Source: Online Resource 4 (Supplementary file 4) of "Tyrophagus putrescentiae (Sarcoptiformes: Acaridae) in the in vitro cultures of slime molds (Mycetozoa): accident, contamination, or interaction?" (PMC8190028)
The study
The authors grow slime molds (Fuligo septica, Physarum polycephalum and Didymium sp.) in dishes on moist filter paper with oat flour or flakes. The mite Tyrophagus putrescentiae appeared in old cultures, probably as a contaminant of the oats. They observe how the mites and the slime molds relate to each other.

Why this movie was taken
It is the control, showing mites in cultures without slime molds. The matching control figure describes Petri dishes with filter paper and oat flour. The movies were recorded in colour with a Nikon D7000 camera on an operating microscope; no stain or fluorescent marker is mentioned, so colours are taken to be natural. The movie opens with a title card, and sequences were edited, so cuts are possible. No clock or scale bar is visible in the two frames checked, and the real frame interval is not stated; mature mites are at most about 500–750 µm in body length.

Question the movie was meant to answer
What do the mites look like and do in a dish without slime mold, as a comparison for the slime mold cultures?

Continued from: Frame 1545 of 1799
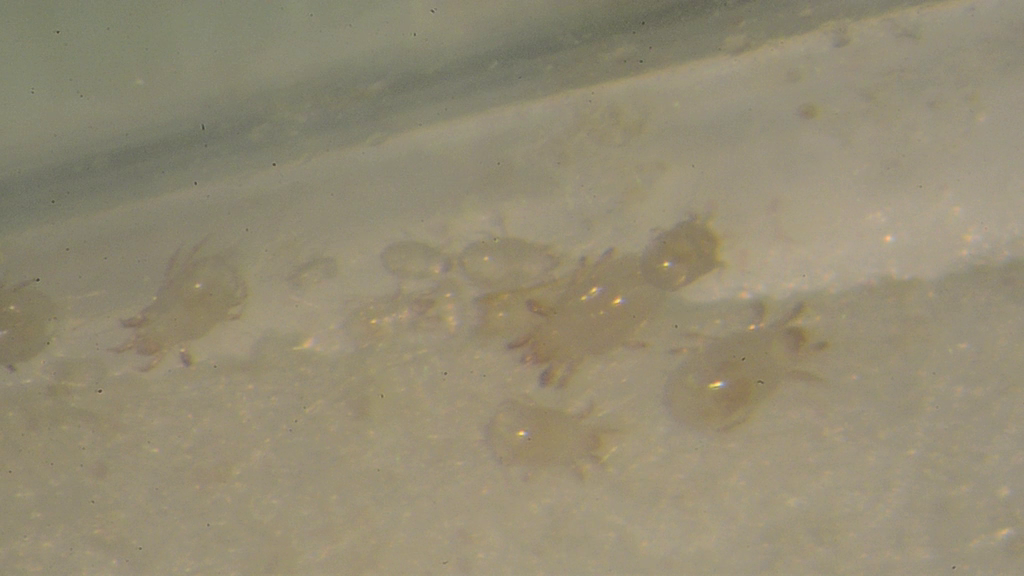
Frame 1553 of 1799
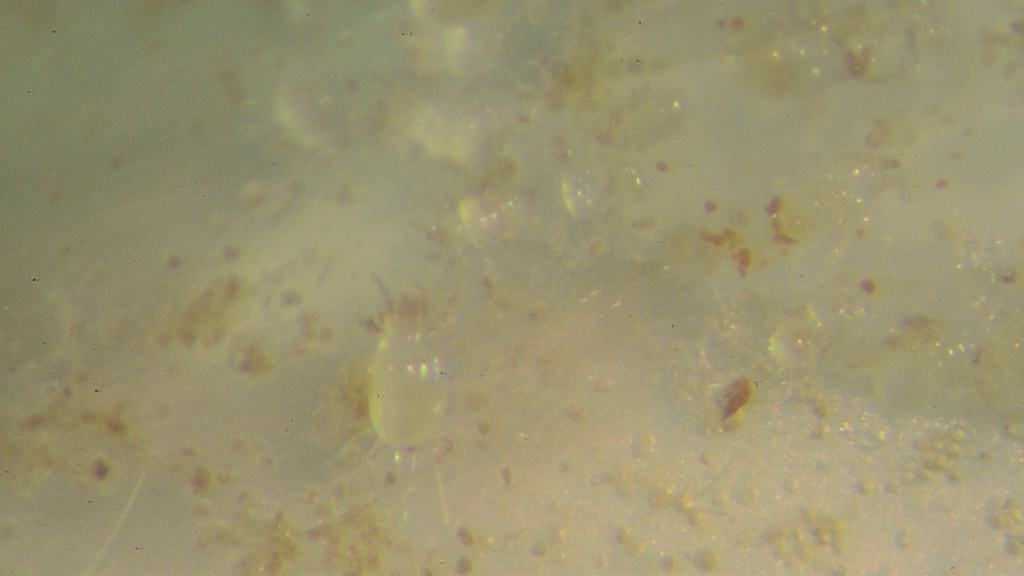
The mites now appear in a different, food-littered part of a dish. This is a new sequence fading in over the last, so the plump mite's departure and the pair's fate cannot be followed further.

One pale, translucent mite stands among scattered particles, its darker legs and mouthparts held forward and its long rear setae trailing behind it. Such setae are typical of Tyrophagus and sense touch behind the body. Blurred pale bodies farther back may be other mites, so the animals may also live dispersed through the debris, not only along a sheltered edge.

The larger dark fragments are probably oat bran. Small rounded beads on the paper, about a tenth of the mite's length, look too small for eggs; they could be flour grains or faecal pellets, which this species drops as compact packets wrapped in a peritrophic membrane (PMC4764834). If pellets, they would indicate past feeding here without slime mold. The mite makes no clear movement yet.

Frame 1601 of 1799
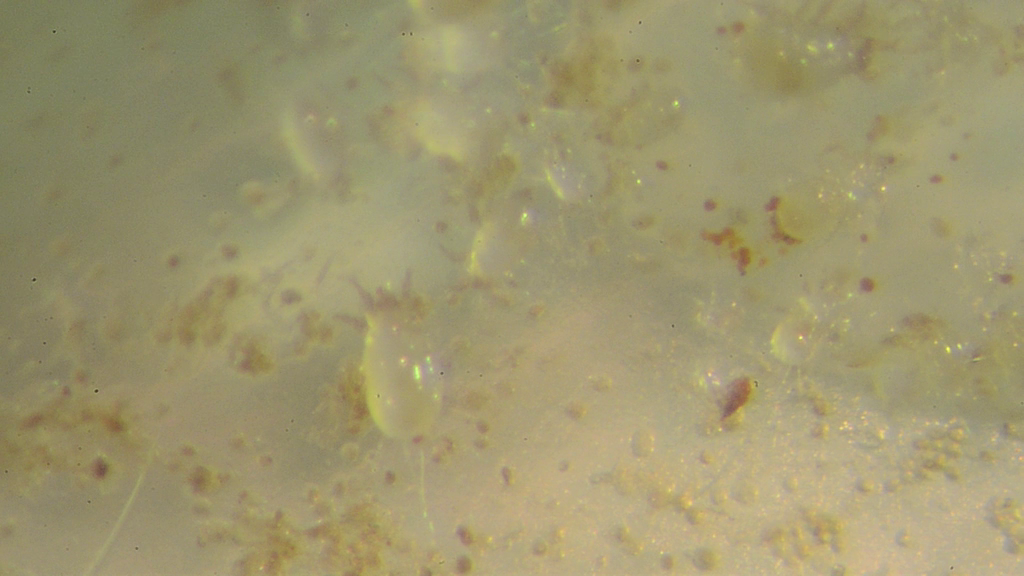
The mites here work singly among the debris, each probing its own small area. A second mite behind the foreground one pivots: its dark front end first points sideways, then swings through roughly a right angle toward the paper, legs stepping round while its body stays nearly in place. It was probably testing the debris there by touch and taste and then moved on, but feeding cannot be resolved.

The foreground mite advances only slightly, spreading and repositioning its forelegs, probably to sample ahead.

Farther back, a large body with dark legs changes posture, confirming at least one more active mite in the debris, while others stay still. Searching through oat litter therefore also occurs without slime mold.

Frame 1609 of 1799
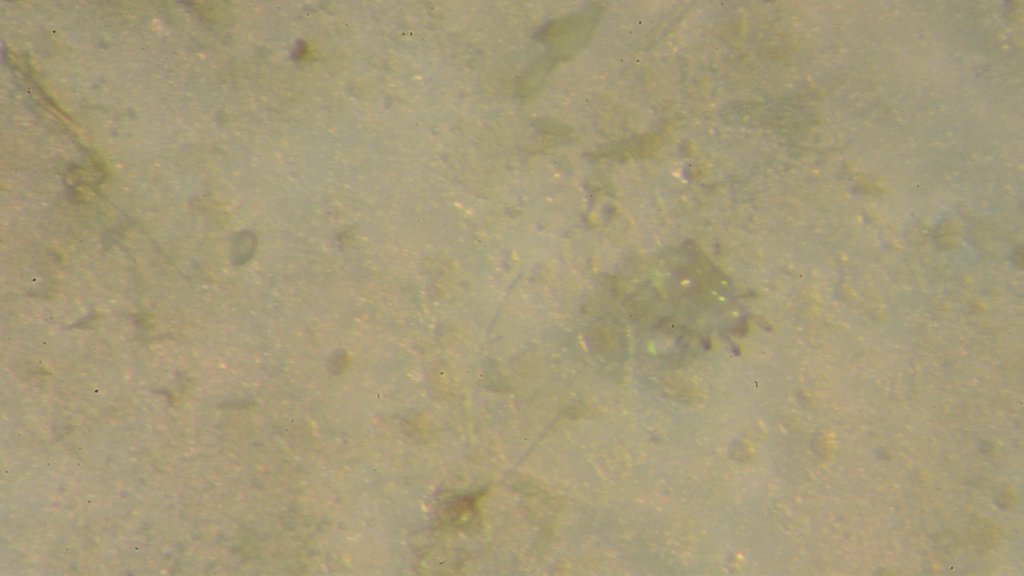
The mite now stands on open, sparsely littered paper, away from the sheltered edge and the thick oat debris. This is another sequence fading in, so the earlier mites cannot be followed further and their disappearance is not dispersal.

The mite's translucent body lets the paper show through, while its darker, probably more hardened legs spread around the front end. It scarcely moves once visible, so it may be resting, sampling or feeding on a thin microbial film. Its broad, uneven outline could also hide a second mite or a cast skin.

Fine threads cross the paper nearby; most lie clear of the mite, so they are probably fungal hyphae or loose paper fibres rather than setae. A smooth oval object, a little over a third of the mite's length and about 1.4 times as long as wide, has about the proportions expected of an acarid egg or empty eggshell, but a starch clump is possible. If it is an egg, the mites are reproducing here without slime mold.

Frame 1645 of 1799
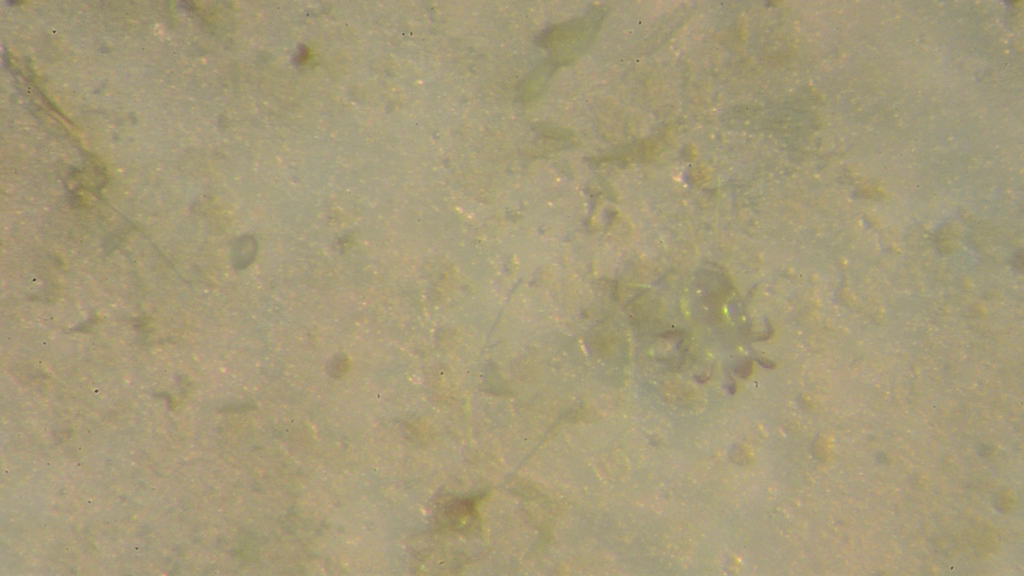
The mite is neither resting nor feeding continuously: it turns off the spot it covered and steps slowly out onto clear paper. In the first half of the interval its rear swings away from the patch beside it while its head advances only a little, so it mostly pivots on its legs. After that it creeps forward, the forelegs lifting, spreading and replanting ahead of the dark mouthparts, probably tasting and touching the surface. Long fine setae become visible trailing from the rear once the body has turned.

The turn uncovers a pale, rounded, crumpled patch with darker edges that stays in place, so the broad outline noted earlier was the mite plus separate material. A cast skin, a dead or still mite, or flour debris would all fit; a cast skin would point to moulting here. The mite may have been feeding at this patch or merely standing over it.

The oval object has not moved, which is compatible with an egg or empty shell but does not prove it.

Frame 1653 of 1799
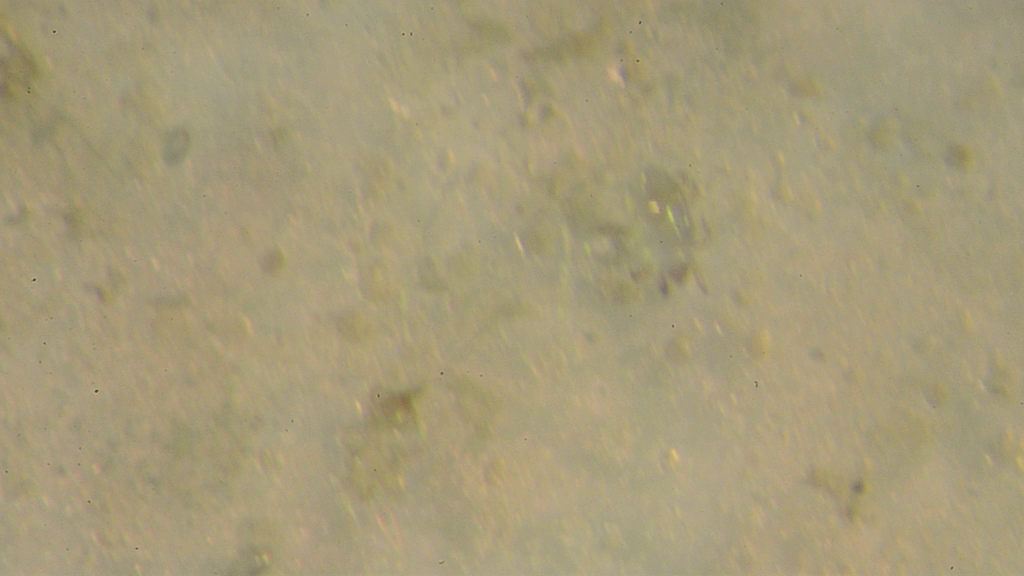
The mite stays beside the crumpled patch and barely travels in this short interval. Measured against the patch, the oval object and the larger debris, which all move together because the dish or view is being shifted, its body keeps nearly the same place and heading. Its outer legs do change posture: those spread sideways come to lie closer and point more forward around the dark mouthparts. This fits a step or a further sampling reach, but motion blur runs in the same direction and could exaggerate it.

The mite does not turn or run as the view moves. If the dish itself is being moved, the jolt is apparently too mild to trigger visible escape.

The patch shows no movement of its own, which makes a walking second mite less likely and leaves a cast skin, a motionless or dead mite, or flour. The oval object also stays put relative to the paper, still consistent with an egg or empty shell.

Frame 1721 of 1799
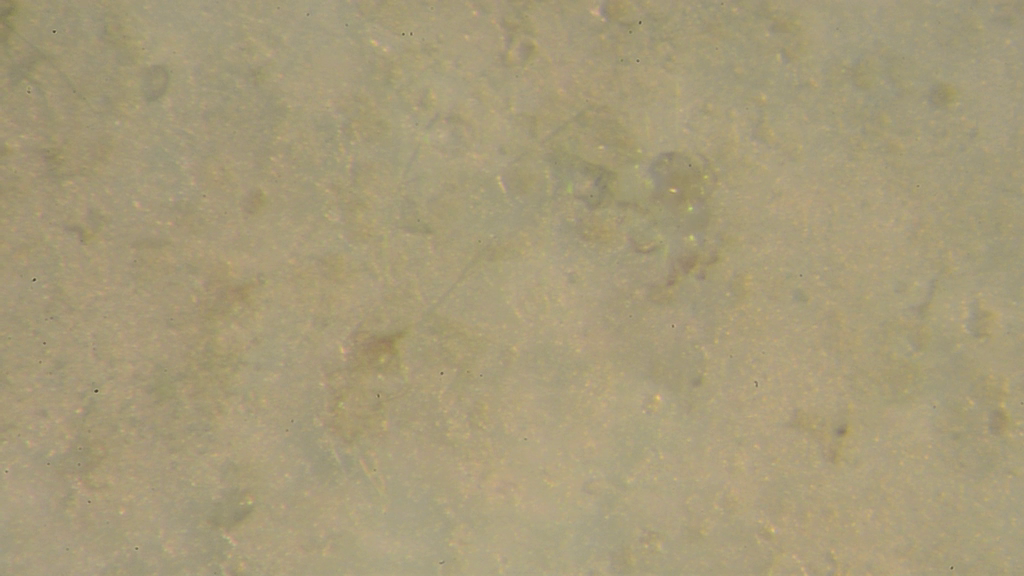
The mite creeps forward in short steps, opening a clear strip of paper between its flank and the crumpled patch. Most of the advance comes early; it then slows as its front end nears a small rounded particle. By the end one foreleg reaches the particle, with the dark mouthparts just short of it, and its heading has hardly changed. This looks like slow search, the legs probably testing the paper by touch and taste and the mite stopping at a possible flour grain or faecal pellet. The meeting could be chance, and no biting can be resolved, partly because the scene then dissolves into the next shot.

The patch stays in place and shows no movement of its own. A dark, limb-like strip along its edge lengthens toward the mite as the mite moves off, so that strip is probably the mite's hind leg or its shadow rather than part of the patch. A cast skin, shrivelled carcass or flour all remain possible. The straight thread beside it also stays put as the mite leaves, so it is a hypha or fibre, not a seta. The oval object shows a darker rim around a paler centre, compatible with an egg or empty shell.

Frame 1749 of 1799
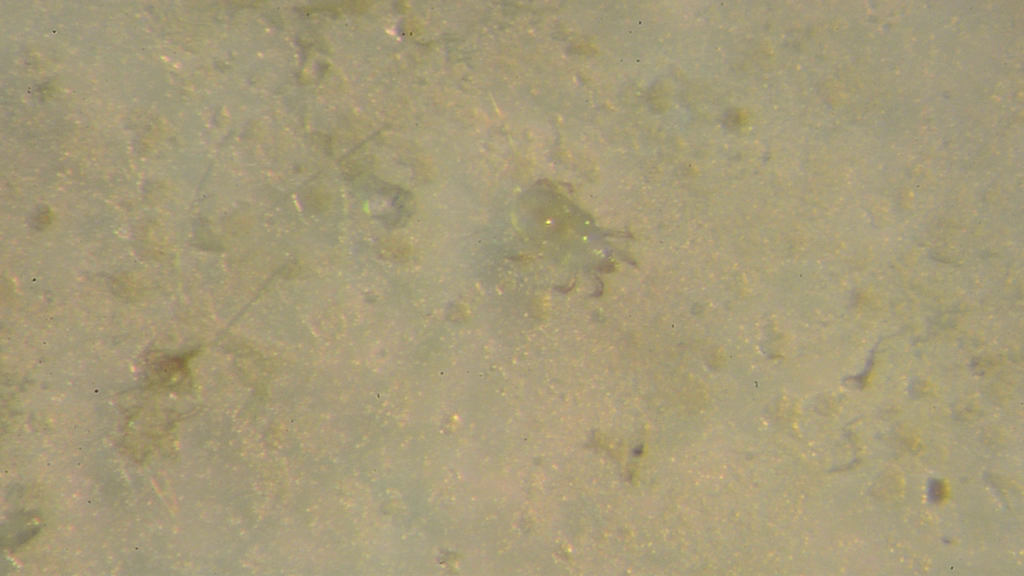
The mite has left the small particle and now stands farther out on the paper. The particle stays beside the same crumpled patch, which rules out the mite carrying it off. Its gap from the patch has nearly doubled, and its head has swung from along the patch's flank to pointing away from it. This change appears at once across a dissolve between two shots of the same place, so its walking speed and route, and how long it stayed at the particle, cannot be judged.

After that, the mite hardly travels relative to the patch and thread, although the view shifts. It holds its front legs spread ahead of its dark mouthparts, which fits pausing to sample the paper or resting; no biting is visible. With the mite clear of it, the patch proves to be compact, glassy and dark-rimmed, about half the mite's length, and quite still. A collapsed cast skin or carcass would fit, and so would a droplet or other translucent debris. The stop-and-go search seems to continue without slime mold or company.

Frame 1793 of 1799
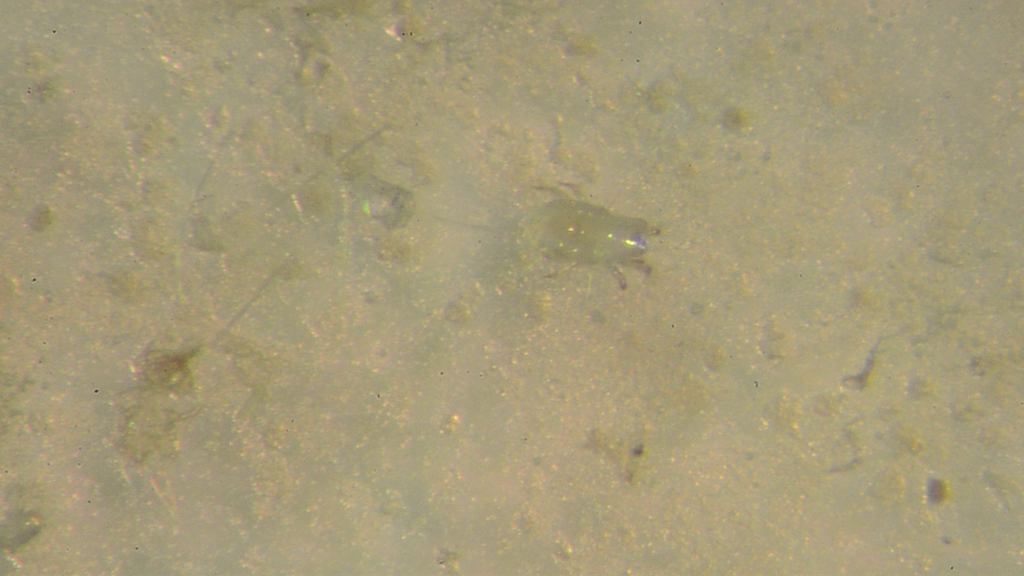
The mite resumes its search with a slow turn and a short advance, so its last halt was a pause rather than settled resting or feeding. Its body swings through roughly 20 degrees, mostly in the first half of the interval, while its front end moves forward by about a third of a body length. The forelegs draw in around the mouthparts during the turn, reach ahead, then spread again. This fits stepping combined with touch and taste sampling, though no particular cue or biting is visible.

A fine, straight line comes into view behind the rear as the body turns and stays roughly in line with it, so it is probably a long trailing seta or its shadow. The crumpled patch and its thread remain still, consistent with inert material.

As a control, the movie shows clustering, probable mating and solitary searching without slime mold; feeding, egg laying and moulting remain unproven.

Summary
Tyrophagus putrescentiae mites live here on moist filter paper with oats. They lose water through thin cuticle and probably find food, moisture and mates with chemical- and touch-sensing hairs. Times are frame numbers, since the real interval is unknown and the movie is edited.

In the first sequence (about 217–1077), roughly a dozen mites crowd where paper meets wall, some of them around a motionless straw-coloured piece that is probably oat. Some stay planted, mouthparts down, while others come and go; a plump mite climbs over a planted neighbour (by 617) and meets the large mite head to head (809); another walks out (809–817), returns (1017) and wedges among its neighbours (1077). A large mite keeps a smaller one at its rear, probably mating.

A second crowded sequence (1089–1545), probably at the same spot, repeats this: a rear-to-rear pair turns together, the large mite sets its mouthparts at the straw-coloured piece, wall walkers turn toward the paper, and a plump mite leaves the core by 1545.

Next, mites probe singly among oat debris (1553–1601). Last, one mite uncovers a crumpled patch on open paper (1609–1645), creeps to a particle (1721), appears farther out after a dissolve (1749), then resumes searching (1793).

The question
Partly answered. Without slime mold, the mites are pale, translucent and rounded, with darker legs and mouthparts, long trailing setae and mixed body sizes (817, 1189, 1793). They cluster at the sheltered edge, tolerate contact and even being climbed on, probably mate (417–1077, 1089–1545) and search alone through debris or over open paper (1553–1793). None of these behaviours therefore requires a slime mold.

Feeding is suggested by planted, head-down mites (417–817) and by the large mite's mouthparts at the straw-coloured piece (1145–1189), but no biting is resolved. Egg laying and moulting remain unproven. The edited clips, unknown interval and missing scale prevent measuring speed, density or population growth, so the comparison with slime mold cultures can only be qualitative.

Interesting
First, the rear-to-rear pairs stay joined while the large mite turns (417–1077, 1145–1545). This could be prolonged copulation, perhaps with the male guarding his mate; among related acarids, guarding after copulation is reported in Rhizoglyphus robini but not in Sancassania berlesei (PMC7069193). I am fairly confident of mating, but not of guarding. Continuous timed filming, sexing the pairs and adding rival males would test both.

Second, the crowd at the wall exchanges members: one mite leaves and returns (809–1077), while the plump mite departs (1545). The straw-coloured piece, moisture, shelter or mite odour could hold them. Clustering is clear; its cause is not. Choice dishes varying each cue separately, including paper previously occupied by mites, would separate them.

Third, a smooth oval over a third of the mite's length (1609–1721) and a compact, glassy, crumpled patch (1609–1793) lie near the solitary mite. They could be an egg or empty shell and a cast skin or carcass, hinting at reproduction and growth on oats alone. I have low confidence in both identities and moderate confidence that the patch is inert. Higher-magnification imaging, iodine staining for starch and watching for hatching would identify them.

